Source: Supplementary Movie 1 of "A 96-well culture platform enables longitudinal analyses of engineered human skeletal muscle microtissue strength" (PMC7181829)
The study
The authors cast 96-well silicone (PDMS) plates in which each well holds two flexible vertical micro-posts. Primary human myogenic progenitors (CD56+, from patients' back muscle biopsies) are seeded in a fibrin-based hydrogel around the posts, form a microtissue (hMMT) anchored between them, and are switched to differentiation medium (Day 0). The authors then study the tissues' structure, function and responses to compounds in the dish.

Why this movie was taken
It is part of the basic functional description of the tissues. It shows hMMTs after 10 days of differentiation; no electrical, chemical or drug treatment is described for it. It is bright-field, recorded with an iPhone SE, with no fluorescent marker; the colour is not described as reporting anything. Three representative clips are shown one after another, so abrupt changes of view may be cuts between clips. Magnification, frame interval and playback speed are not stated; no clock or scale bar is visible in the two frames checked.

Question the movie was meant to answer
What, if anything, do the microtissues do at this stage when left unstimulated?

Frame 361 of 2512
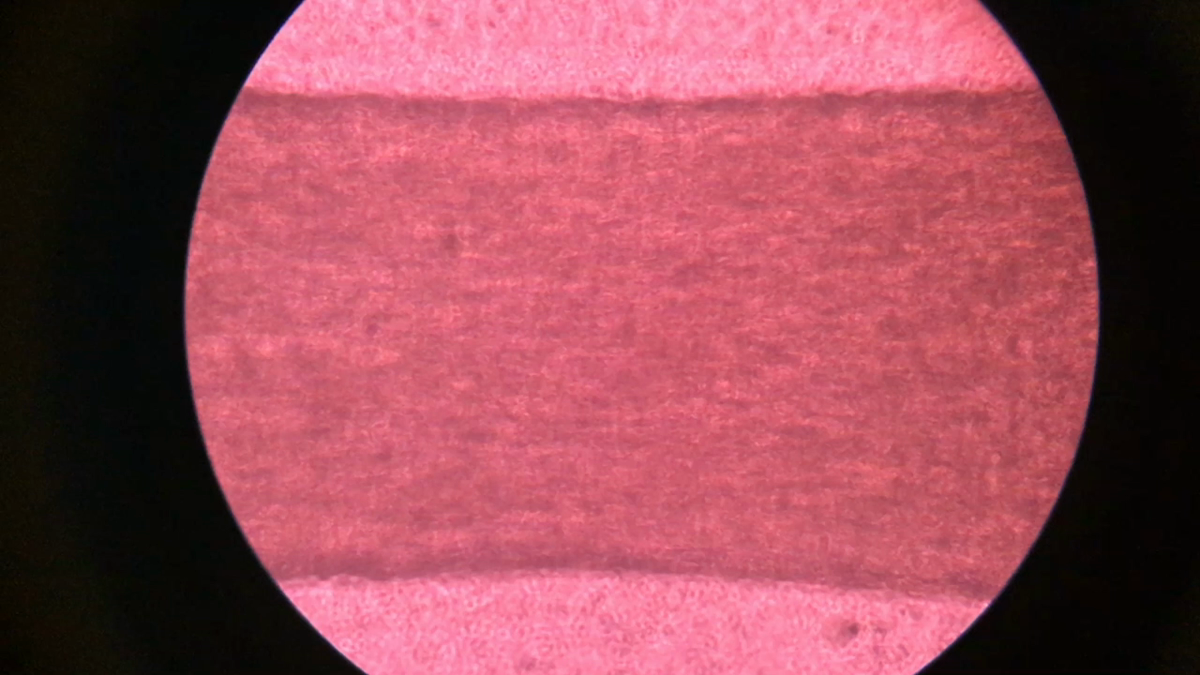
This is a strip of human skeletal muscle built from patient progenitors, which remodel a fibrin gel into a compact cable held between two flexible posts, both outside this view. In such cultures, tension between the anchors aligns the progenitors as they exit the cell cycle and fuse into multinucleated myotubes, which then assemble sarcomeres. When a mature myotube's membrane depolarises, voltage sensors (Cav1.1) open ryanodine receptors on the sarcoplasmic reticulum, calcium binds troponin, and myosin pulls on actin, shortening the cell along its axis. These tissues have no motor nerve, so the movie asks whether ten-day myotubes can trigger that sequence themselves, and whether neighbours twitch separately or together.

Here the tissue is dense and continuous, with fine streaks running along its length, as expected of myotubes and matrix aligned with the load between the posts. Its free margins are sharp, and one bows gently inward, consistent with cells having compacted the gel under sustained tension. Unlabelled bright-field resolves neither single myotubes clearly nor sarcomeres, so fusion and striation are inferred. A single frame also cannot separate rest from contraction; a twitch should appear as brief, reversible shortening along the streaks, unlike drift, which would carry tissue and background together.

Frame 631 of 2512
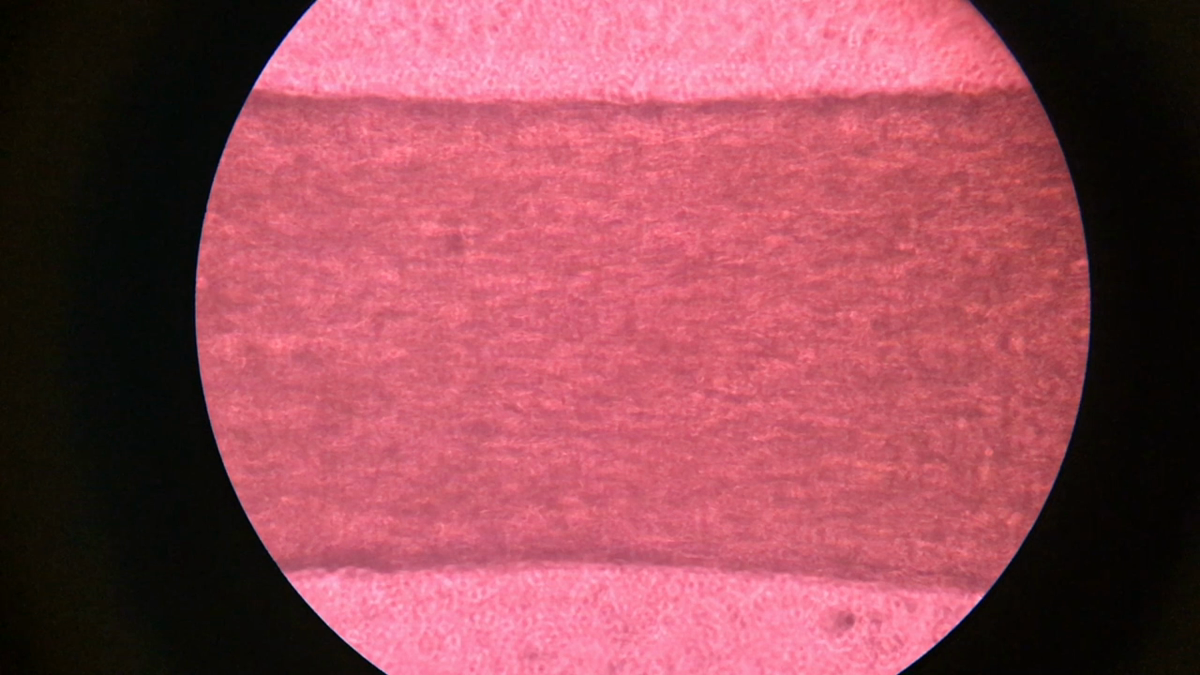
The muscle strip twitches on its own: groups of myotubes shorten, pull their neighbours and let go while the field outside the strip stays put. The strongest group lies off-centre and fires five times, starting near frames 411, 466, 526, 581 and 626. Each time, tissue from both sides is drawn together along the axis, shortening that patch by about 1.5–2% over a length of roughly a fifth of the strip's width, and the inactive tissue in series is carried along.

Each pull develops within about 10 frames and takes another 20–30 to recoil. The quick rise and slower return fit calcium release and cross-bridge attachment followed by SERCA uptake and elastic recoil, although bright-field reports none of these. A narrower band nearer one margin fires more often, about every 35–40 frames and at first out of step with the main group, so at least two sets of myotubes set their own timing. Comparable human muscle bundles begin to twitch spontaneously within days of differentiation (PMC4337710).

The slow change in size of the whole view late in the interval includes the field edge, so it is a refocus and not contraction.

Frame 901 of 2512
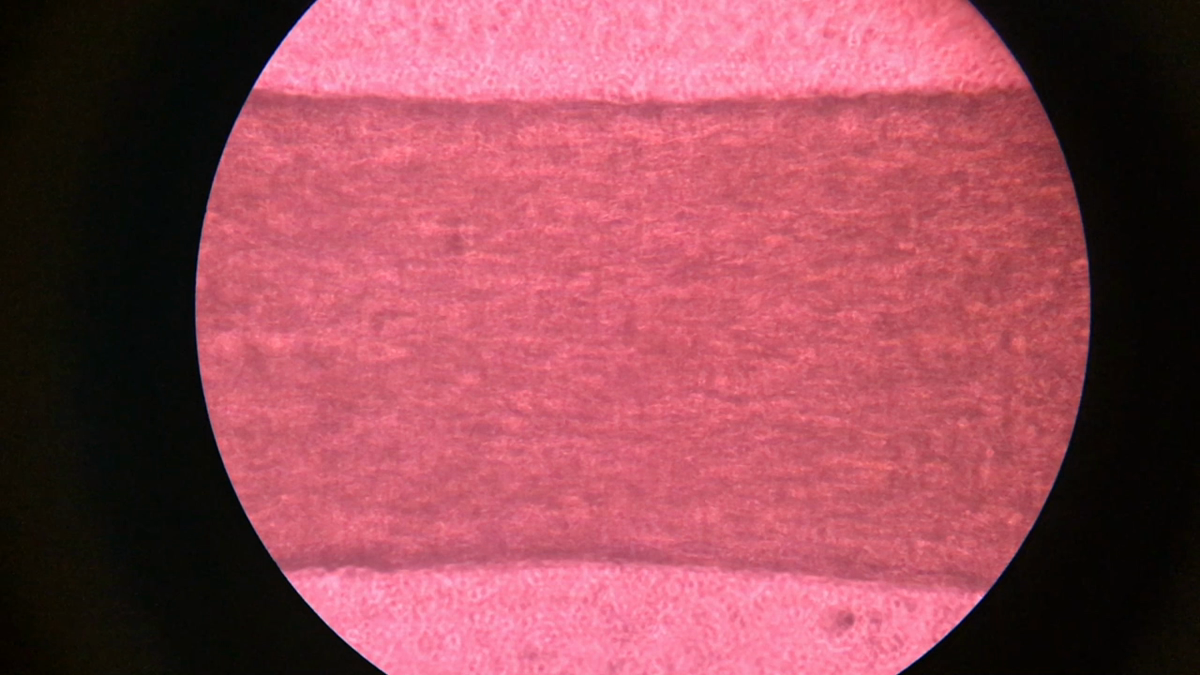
The main group of myotubes keeps twitching, six more times, starting near frames 671, 716, 756, 796, 831 and 871, and its rhythm quickens from about 45 frames between twitches to 35–40. The pull spreads well beyond the patch that shortens: the rest of the strip and both margins shift slightly with each beat and then return, because the active myotubes share load with quiet cells and matrix.

The band nearer one margin behaves differently. It fires near frames 671, 721 and 781, twice together with the main group and once between its beats, and then falls silent while the main group continues. The changing phase shows that one group does not simply drive the other, and the pause shows that activity can stop in one set of myotubes without stopping its neighbours.

Skeletal muscle has no dedicated pacemaker, so the rhythm probably comes from unstable membranes in the myotubes themselves. Cells shortening together within a group may be one long myotube, or several joined by the electrical coupling or incomplete fusion inferred in young rat cultures (PMC5095645); the movie cannot tell these apart.

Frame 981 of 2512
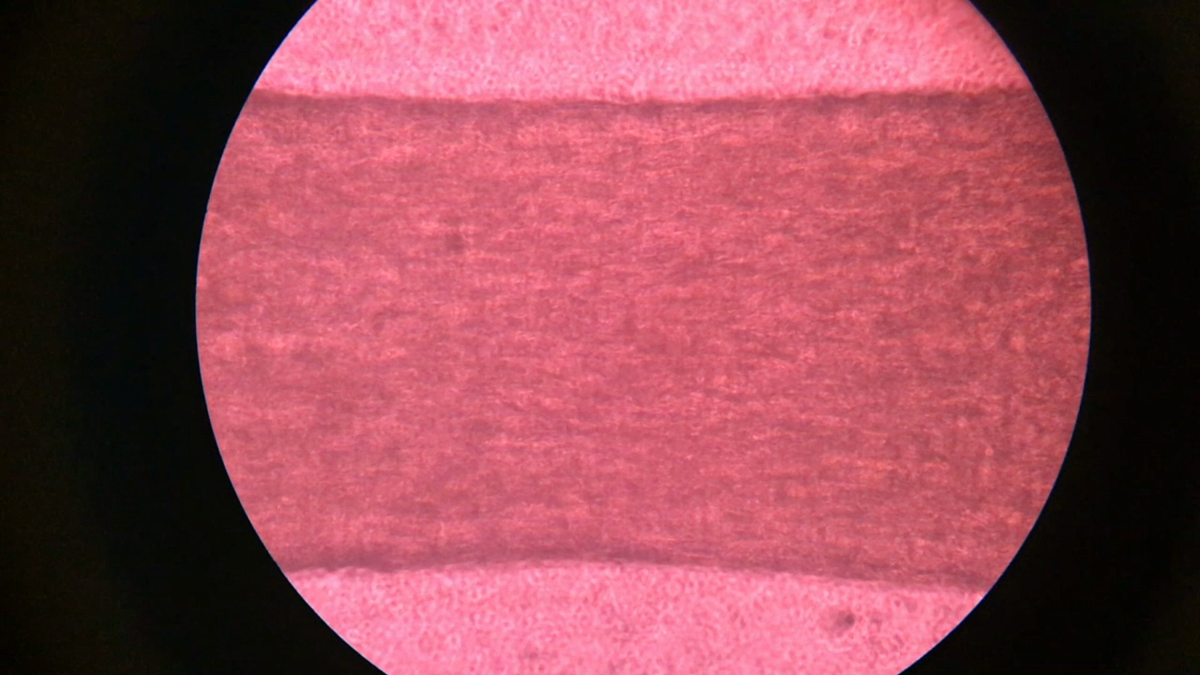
The main group of myotubes twitches three more times, starting near frames 906, 941 and 976, now at an even spacing of about 35 frames, its fastest so far. Each beat again draws tissue from both sides toward the same patch along the axis and then lets it recoil, except that the last pull is still held as this interval ends.

The patch returns to nearly the same length between beats, so calcium is probably cleared and most cross-bridges detach before the next release. The twitches are therefore still separate and not fused into a held contraction. The group's repeatable position and direction fit the same myotubes firing each time.

The cause of the quickening is not visible. A slow drift in membrane excitability, a change in temperature once the plate is on the microscope, or the mechanical disturbance of handling could each do it.

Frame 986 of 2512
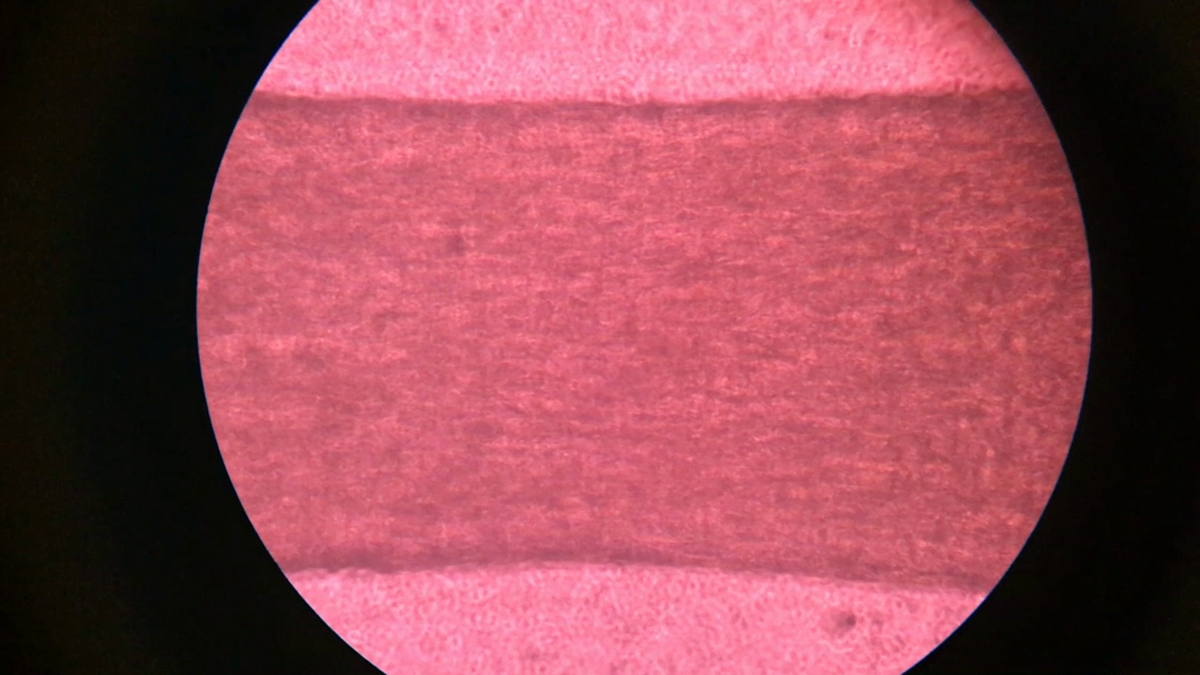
The main group of myotubes relaxes within these few frames. The pull that was still held at the start lets go, and landmarks on either side of the active patch recover most of the distance they had lost. That recovery fits calcium being taken up and cross-bridges detaching, while the stretched matrix and neighbouring tissue pull the patch back to length.

The whole view, including the field outside the strip, also shifts slightly, so only the change in spacing between landmarks counts as tissue movement here. The spacing changes within the strip but not in the field outside it, which separates the recoil from the shift.

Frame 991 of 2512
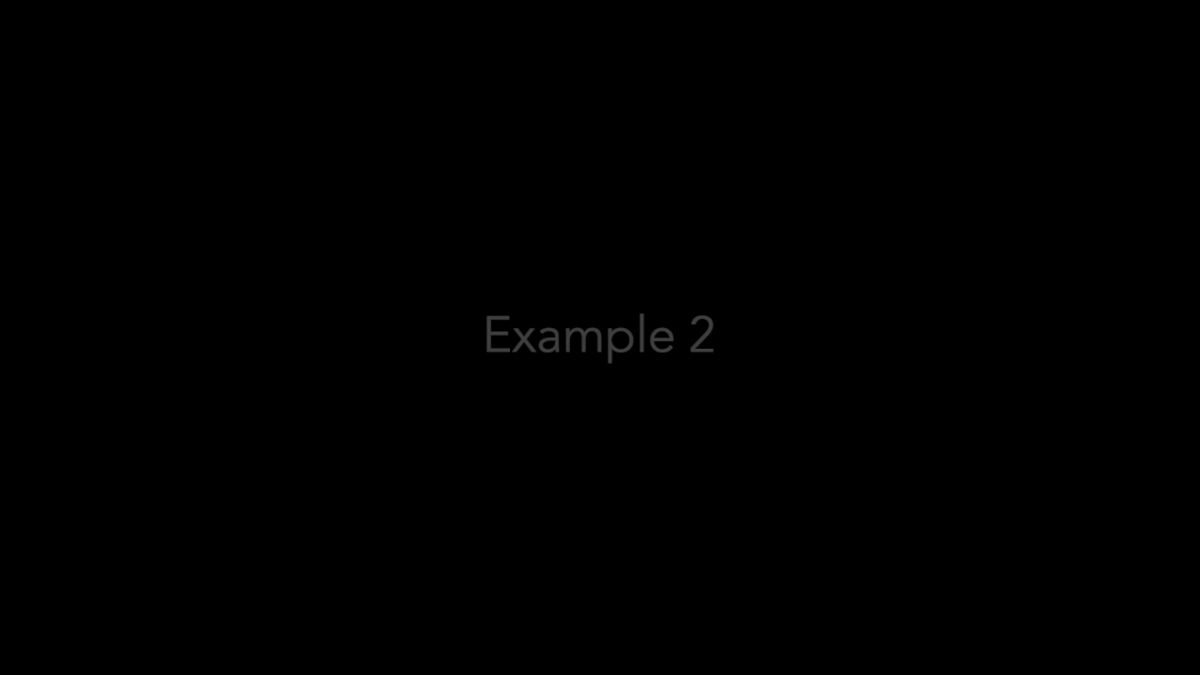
The first muscle strip's record ends here, just after a twitch has relaxed; the movie cuts to a title card announcing a second example, so the blackout says nothing about the tissue's physiology. That strip fired repeatedly without a stimulus: its main group of myotubes twitched about 14 times with a quickening rhythm, and a second band twitched on its own timing before falling silent.

The next view probably shows another microtissue or region, and any difference in its width or margin shape should not be read as contraction. Differentiation is rarely uniform between such cultures, so fusion, sarcomere assembly and excitability may differ. The useful question is whether its myotubes also fire in separate groups. If so, local independent activity would look like a general habit at this stage, and not a peculiarity of one strip.

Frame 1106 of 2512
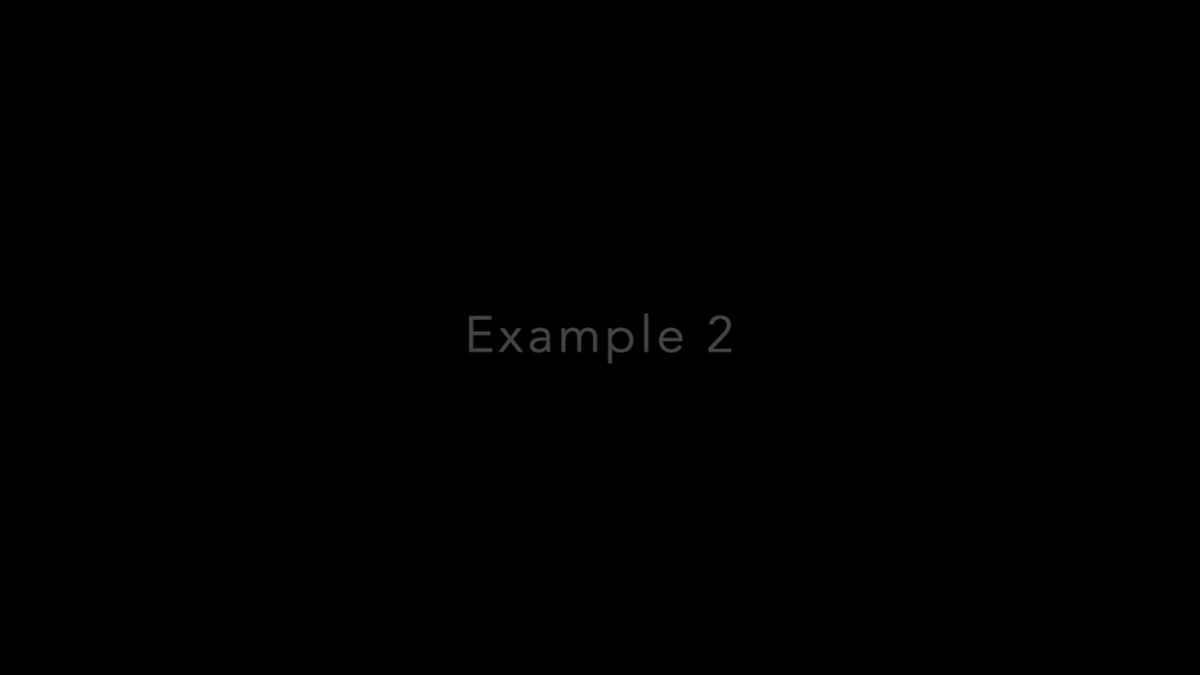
No muscle tissue is in view during this interval: the title card for the second example stays up throughout, so nothing can be learned here about contraction, rest or excitability. The gap is editorial, and it should not be counted as quiet time for either microtissue.

The evidence therefore stands where the first strip left it, with repeated local twitches in at least two groups of myotubes that did not share one rhythm. When the second example appears, its first frame may catch the tissue in any phase of a twitch, so a resting length has to come from following it over several beats. The most telling sign of self-triggered contraction is again streaks that shorten along the tissue axis and then recoil while the surrounding field stays still.

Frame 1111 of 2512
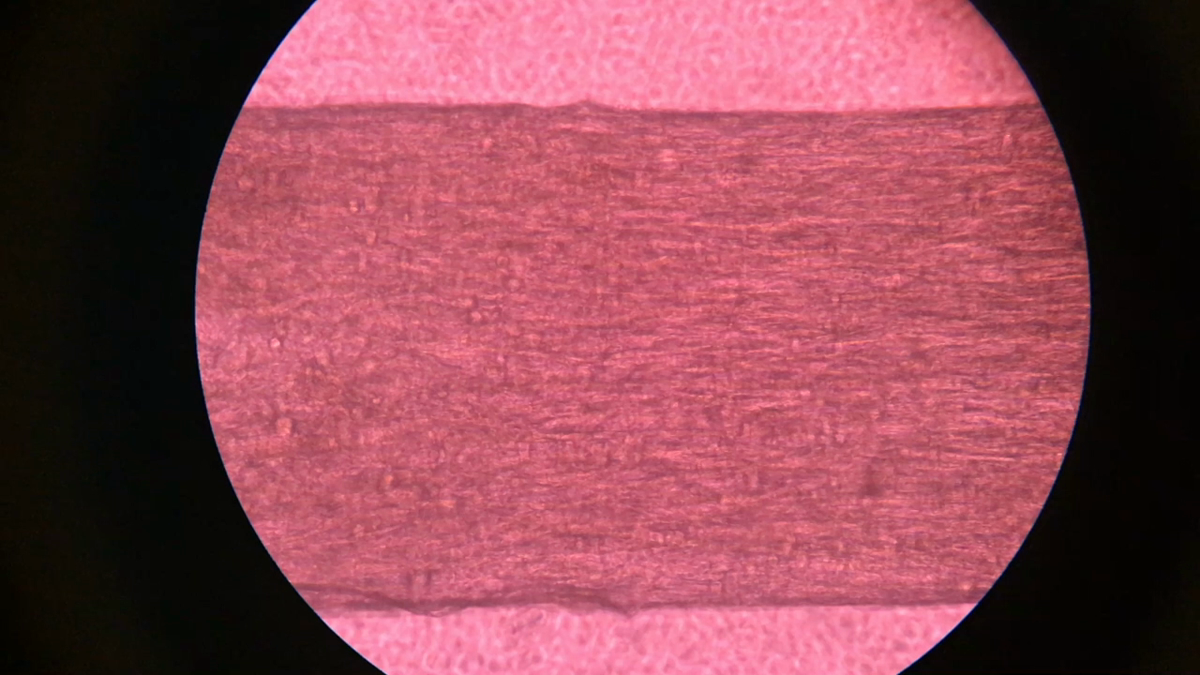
The second example is a broad, dense muscle strip whose fine streaks run along its length between nearly parallel margins, as expected if tension between the posts has aligned the myotubes and matrix. The streaks look long and continuous toward one end but shorter and more granular toward the other. Fusion and alignment may be less advanced there, or that end may simply lie at a different focal depth.

A few small rounded bodies sit among the streaks, probably unfused or dying cells. One margin carries shallow folds, perhaps a loose surface layer of cells and matrix that bears less load than the core.

The tissue has only just appeared, so neither rest nor contraction can be judged yet. The rounded bodies and marginal folds can serve as landmarks: a twitch should move them relative to the textured background outside the strip. A pull from only some myotubes should displace nearby landmarks more than distant ones.

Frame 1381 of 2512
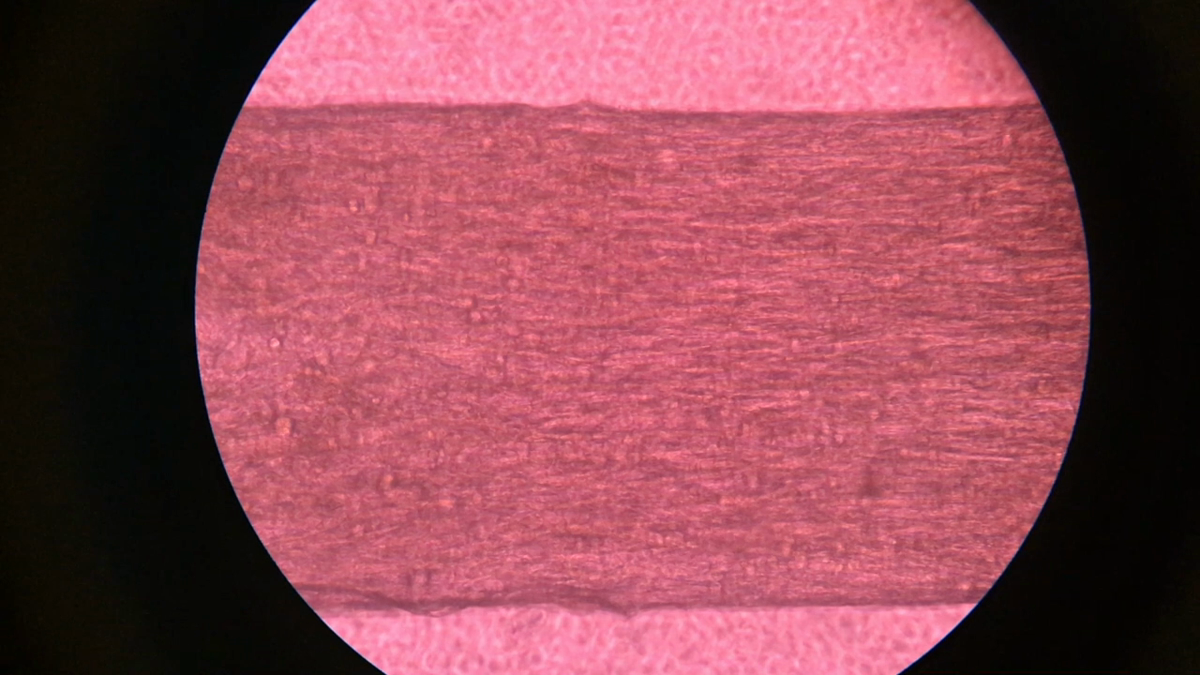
The second muscle strip is active too, and here separate groups of myotubes can be seen to start at different times. Tissue along the straighter margin twitches from the outset, about every 60 frames, and its pull swings much of the strip sideways while the field outside stays still. The folded margin moves as well, on a faster beat of about 30–45 frames, so the folds shift back and forth and are not a static landmark.

The core joins in later. A band running from the granular end toward mid-length stays still until about frame 1256, then shortens by about 1–1.5% locally and repeats near 1326. A second group, between that band and the folded margin, stays still until about frame 1316, when it shortens abruptly and then recoils over 40 frames or so. Their first beats came 60 frames apart with no shared trigger visible.

The shortening is clearest in and near the granular half, while the long-streaked end is mostly carried along. Coarse texture here therefore does not mean that the myotubes lack working sarcomeres.

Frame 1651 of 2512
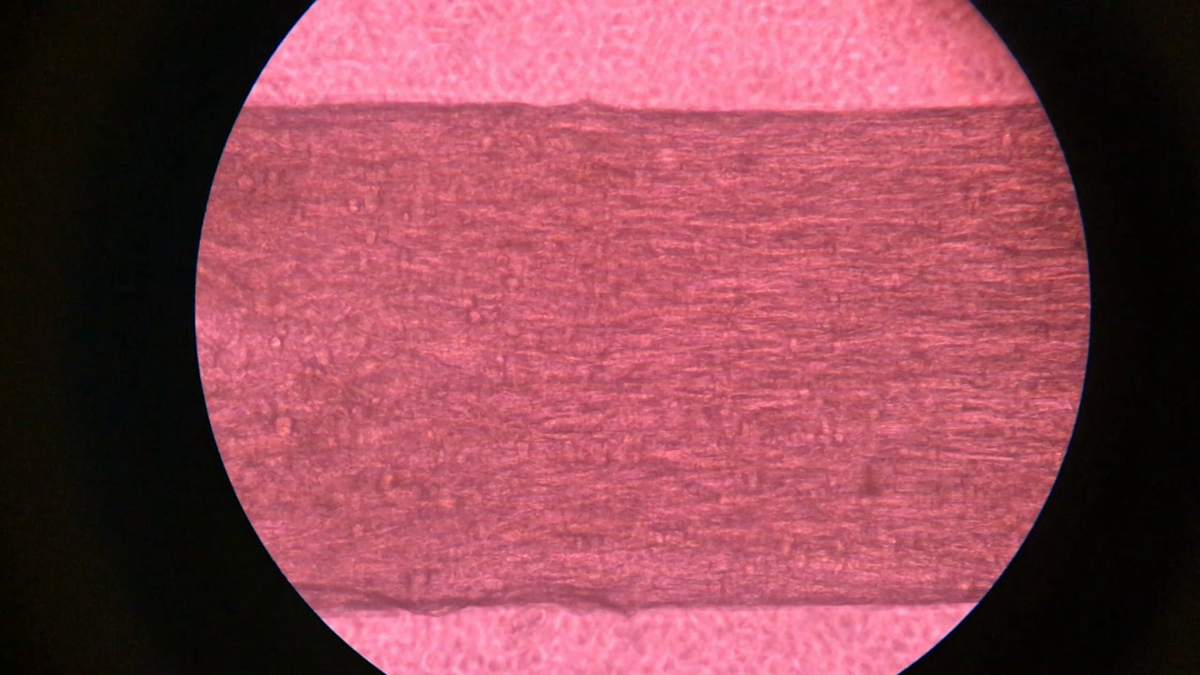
At least four parts of the second muscle strip now twitch on different rhythms. The band at the granular end fires near frames 1386, 1451, 1521, 1576 and 1616, with its intervals shortening from about 65 to 40 frames. The group between it and the folded margin keeps its slower beat, near 1411, 1506 and 1591. The straighter margin continues about every 65 frames, and the folded margin still moves on its own quicker cycle.

The two core groups lie side by side, yet their shortening is essentially uncorrelated in time. One firing group therefore does not dependably recruit its neighbour, even though each tugs on the other through the matrix. This is what membranes that fire independently would produce, and it contrasts with heart muscle, where gap junctions spread each beat.

Within a single group, however, widely separated patches shorten in the same few frames. An action potential running along one long myotube, or along several electrically joined ones, would explain that, whereas mechanical pulling alone would stretch the second patch and not shorten it.

